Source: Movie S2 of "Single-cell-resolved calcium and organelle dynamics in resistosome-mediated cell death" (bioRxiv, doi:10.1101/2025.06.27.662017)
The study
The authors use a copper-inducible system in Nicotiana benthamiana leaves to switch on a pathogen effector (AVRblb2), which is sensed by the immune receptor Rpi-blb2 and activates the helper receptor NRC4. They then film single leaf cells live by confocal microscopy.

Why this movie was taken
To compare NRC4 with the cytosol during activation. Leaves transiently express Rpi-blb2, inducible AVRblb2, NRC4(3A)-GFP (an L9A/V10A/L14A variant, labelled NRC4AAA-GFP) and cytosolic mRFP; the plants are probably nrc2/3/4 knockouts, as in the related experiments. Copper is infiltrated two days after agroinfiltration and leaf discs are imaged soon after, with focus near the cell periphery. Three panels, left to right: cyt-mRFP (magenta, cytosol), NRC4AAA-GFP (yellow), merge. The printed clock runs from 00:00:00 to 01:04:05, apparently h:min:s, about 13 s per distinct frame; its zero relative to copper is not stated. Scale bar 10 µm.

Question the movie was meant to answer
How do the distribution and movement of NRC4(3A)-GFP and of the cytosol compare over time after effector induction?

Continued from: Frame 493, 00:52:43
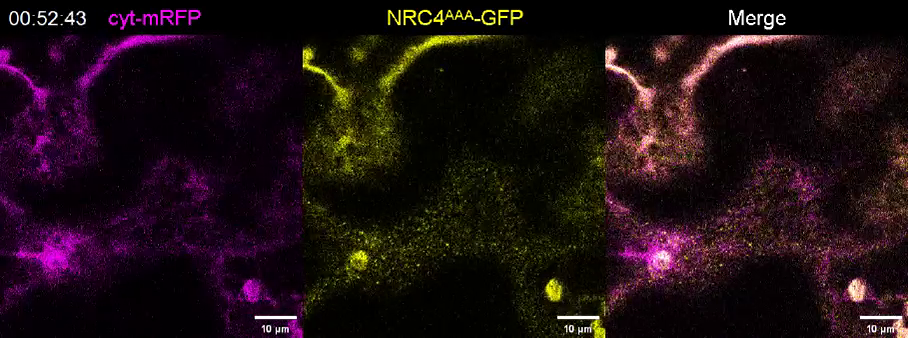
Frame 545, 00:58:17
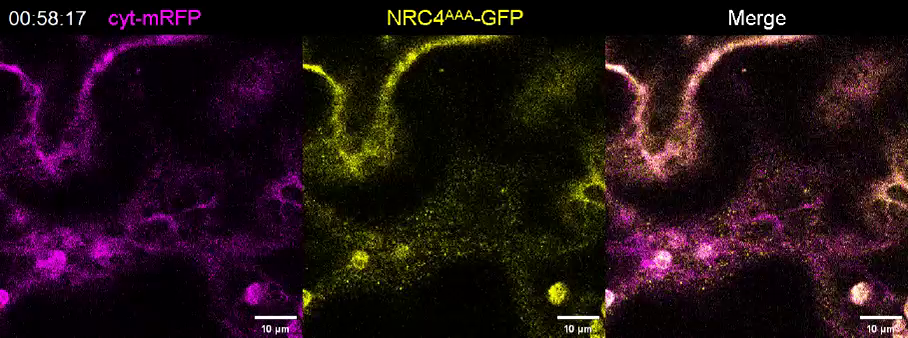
The cells still stream, and the middle cell's NRC4 dots again stay put as cytosol is reorganised beneath them. There mRFP forms a forked node by 00:53:41, several near-parallel strands by 00:54:32 and a long strand toward the lower-right probable chloroplast at 00:55:30. That disperses, and by 00:58:17 a thin curved strand has formed. NRC4 copies none of these clearly and keeps its field of about 100 dots. The one near the upper right margin dims at about 00:53 and brightens again without leaving its place. At the right edge, by contrast, NRC4 clearly marks the looped strands that mRFP shows at 00:58:17, so the imaging can still detect receptor in cytosol. This favours membrane-held clusters in the middle cell; whether each is a resistosome the movie cannot tell.

In the left lobe, a neck bridge at 00:53:41 opens, and a pocket of probable vacuole extends from the neck until cytosol forms a V around it by 00:58:17. A deeper focus there could contribute. NRC4 matches mRFP along both arms and at the tip, so it still looks mostly soluble.

A second round body beside the left probable chloroplast, seen with both markers, is probably another plastid rather than a cluster.

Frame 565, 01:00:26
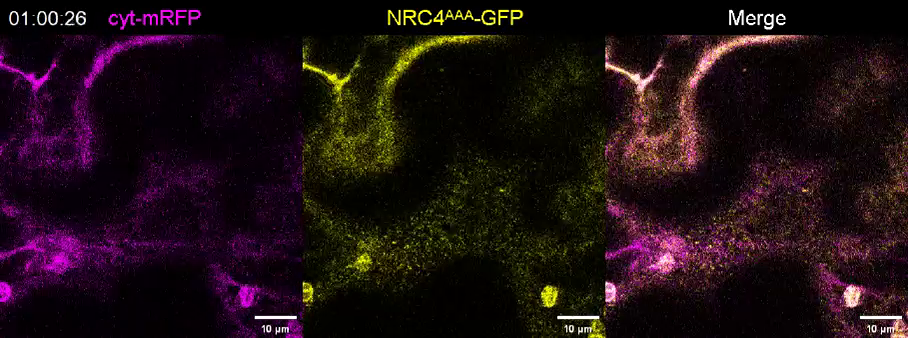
The middle cell keeps moving cytosol beneath NRC4 dots that do not follow it. Its mRFP forms long diagonal strands at 00:59:02, a branched cluster at 00:59:22, another strand at 00:59:41, then a sheet, with cytosol gathered around the left probable chloroplast. The brighter NRC4 dot near the upper right margin is present throughout from 00:58:17 to 01:00:26 and shifts no more than about a quarter of a micrometre, while mRFP shows no such dot. Bulk flow would have carried a cytosolic body away in seconds, so this dot is anchored, most likely at the plasma membrane. Its molecular make-up is not shown.

A strand reaches the lower-right probable chloroplast by 00:58:37 and persists as the body creeps about 2 µm toward it, which again fits actin-guided hauling.

In the left lobe, the V closes into a clump within 20 s, which later spreads into a sheet, while a side branch at the neck's left becomes a Y-shaped junction. NRC4 matches mRFP throughout, and both fade together from the right-edge loops, so the receptor in those places still looks mostly soluble.

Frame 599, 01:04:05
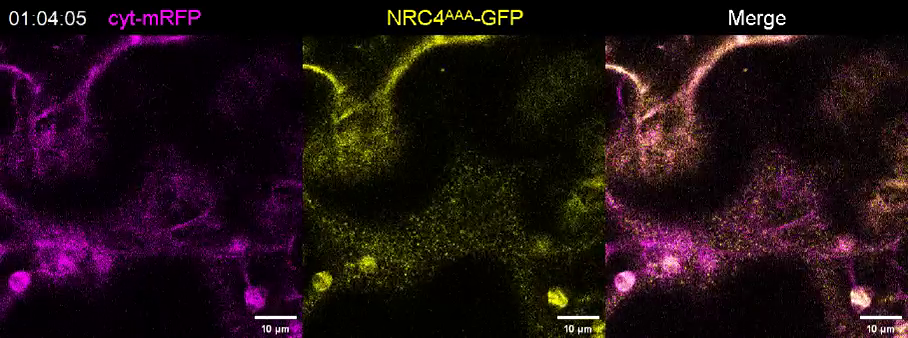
The cells end this hour still streaming. In the middle cell, mRFP forms a long transverse strand at 01:01:05 that fades within about a minute. Cytosol then pools broadly around the left chloroplast-like bodies, and by 01:04:05 a short curved strand has formed nearby. NRC4 copies none of these clearly and keeps about 110 dots in place, the most so far. The brighter dot near the upper right margin loses about half its contrast after 01:01 but stays detectable at the same site, as if a cluster lost receptor or slipped slightly out of focus without moving away. NRC4's swings with mRFP are still only about 40% of their starting size, so the membrane-held pool appears stable.

In the left lobe, a neck bridge at 01:01:05 loosens, and by 01:02:54 a thick band runs from the right cortical layer to a clump at the neck's left. This has broken up by 01:03:26 as cytoplasm gathers deeper in the lobe. NRC4 follows mRFP throughout, so most there still looks soluble.

A round body at the left edge drifts about 4 µm inward, probably a plastid moved by actin. Continued transport fits NRC4(3A) being unable to kill, although the movie has no killing-competent control.

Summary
In these leaf cells, Rpi-blb2 sensing AVRblb2 should switch on NRC4. Other work shows that activated Rpi-blb2 makes this 3A variant oligomerize without cell death, and that the related helper NRC2 gathers in plasma membrane puncta (PMC9975940).

The cells kept streaming for all 64 minutes. Thin cytosolic strands formed, branched and dispersed within tens of seconds, probably as myosin hauled cytoplasm along rearranging actin bundles. The left lobe alternated between bundled strands (00:19:17) and sheets (00:24:38, 00:32:47).

NRC4 began diffuse, moving with mRFP, and in the left lobe it stayed that way to the end. In the middle cell it gathered into stationary dots. The first held its place from about 00:17:47. About 25 were distinct by 00:24:38, 70 by 00:32:47 and 95 by 00:45:39 in about 650 µm², after which the number rose only slowly to about 110. Over the same time NRC4's swings with mRFP in this cell fell to about 40% of their starting size. This points to a gradual move of receptor from cytosol to clusters anchored at the plasma membrane, in some cells only.

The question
Cytosol stayed mobile throughout. NRC4 shared its distribution and movement early on everywhere, and in the left lobe to the end. In the middle cell the two diverged: at 00:45:39 mRFP formed a long strand, at 00:52:43 a halo and at 01:04:05 a curved strand, none clearly copied by NRC4, whose dots stayed put. Some dots could be followed for more than ten minutes, moving only with the specimen's slow drift; others faded within minutes.

Focus does not readily explain this. The plane seems to shift during the first 13 minutes or so, but mRFP in this cell was fairly steady while the dots appeared. The movie does not prove that each dot is a resistosome: it lacks a membrane marker and an uninduced control, and the clock's relation to copper is unknown.

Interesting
1. Neighbouring cells differ: NRC4 forms dots in the middle cell but no comparable field in the left lobe, where dots of similar contrast should have been detectable; faint ones could hide in the brighter soluble signal. A companion movie of NRC4(3A) likewise shows some cells with dots beside one that stays diffuse. Effector or receptor dose, or activation timing, may vary. Moderate to high confidence in the difference, low in its cause. Test with a tagged effector, a membrane marker and z-stacks, with and without copper.

2. The dots accumulate over roughly 20 minutes in cells that keep streaming. In the companion movie of killing-competent NRC4, dots and long filaments become clear within two or three minutes and the cell later collapses. The slow pace and lack of visible filaments here may reflect the 3A change, or just which cells were filmed. Moderate confidence. Test by imaging both forms side by side at matched expression.

3. Probable chloroplasts move a few micrometres, sometimes toward or along strands (before 00:19:17, 00:24:38, 01:00:26), but also rest without visible ones, and cytosol repeatedly gathers around the left ones (00:52:43, 01:04:05). Actin may haul them and trap cytoplasm around them, perhaps during immunity or simply as housekeeping. Low to moderate confidence. Test with an actin marker, chlorophyll imaging, latrunculin and uninduced leaves.

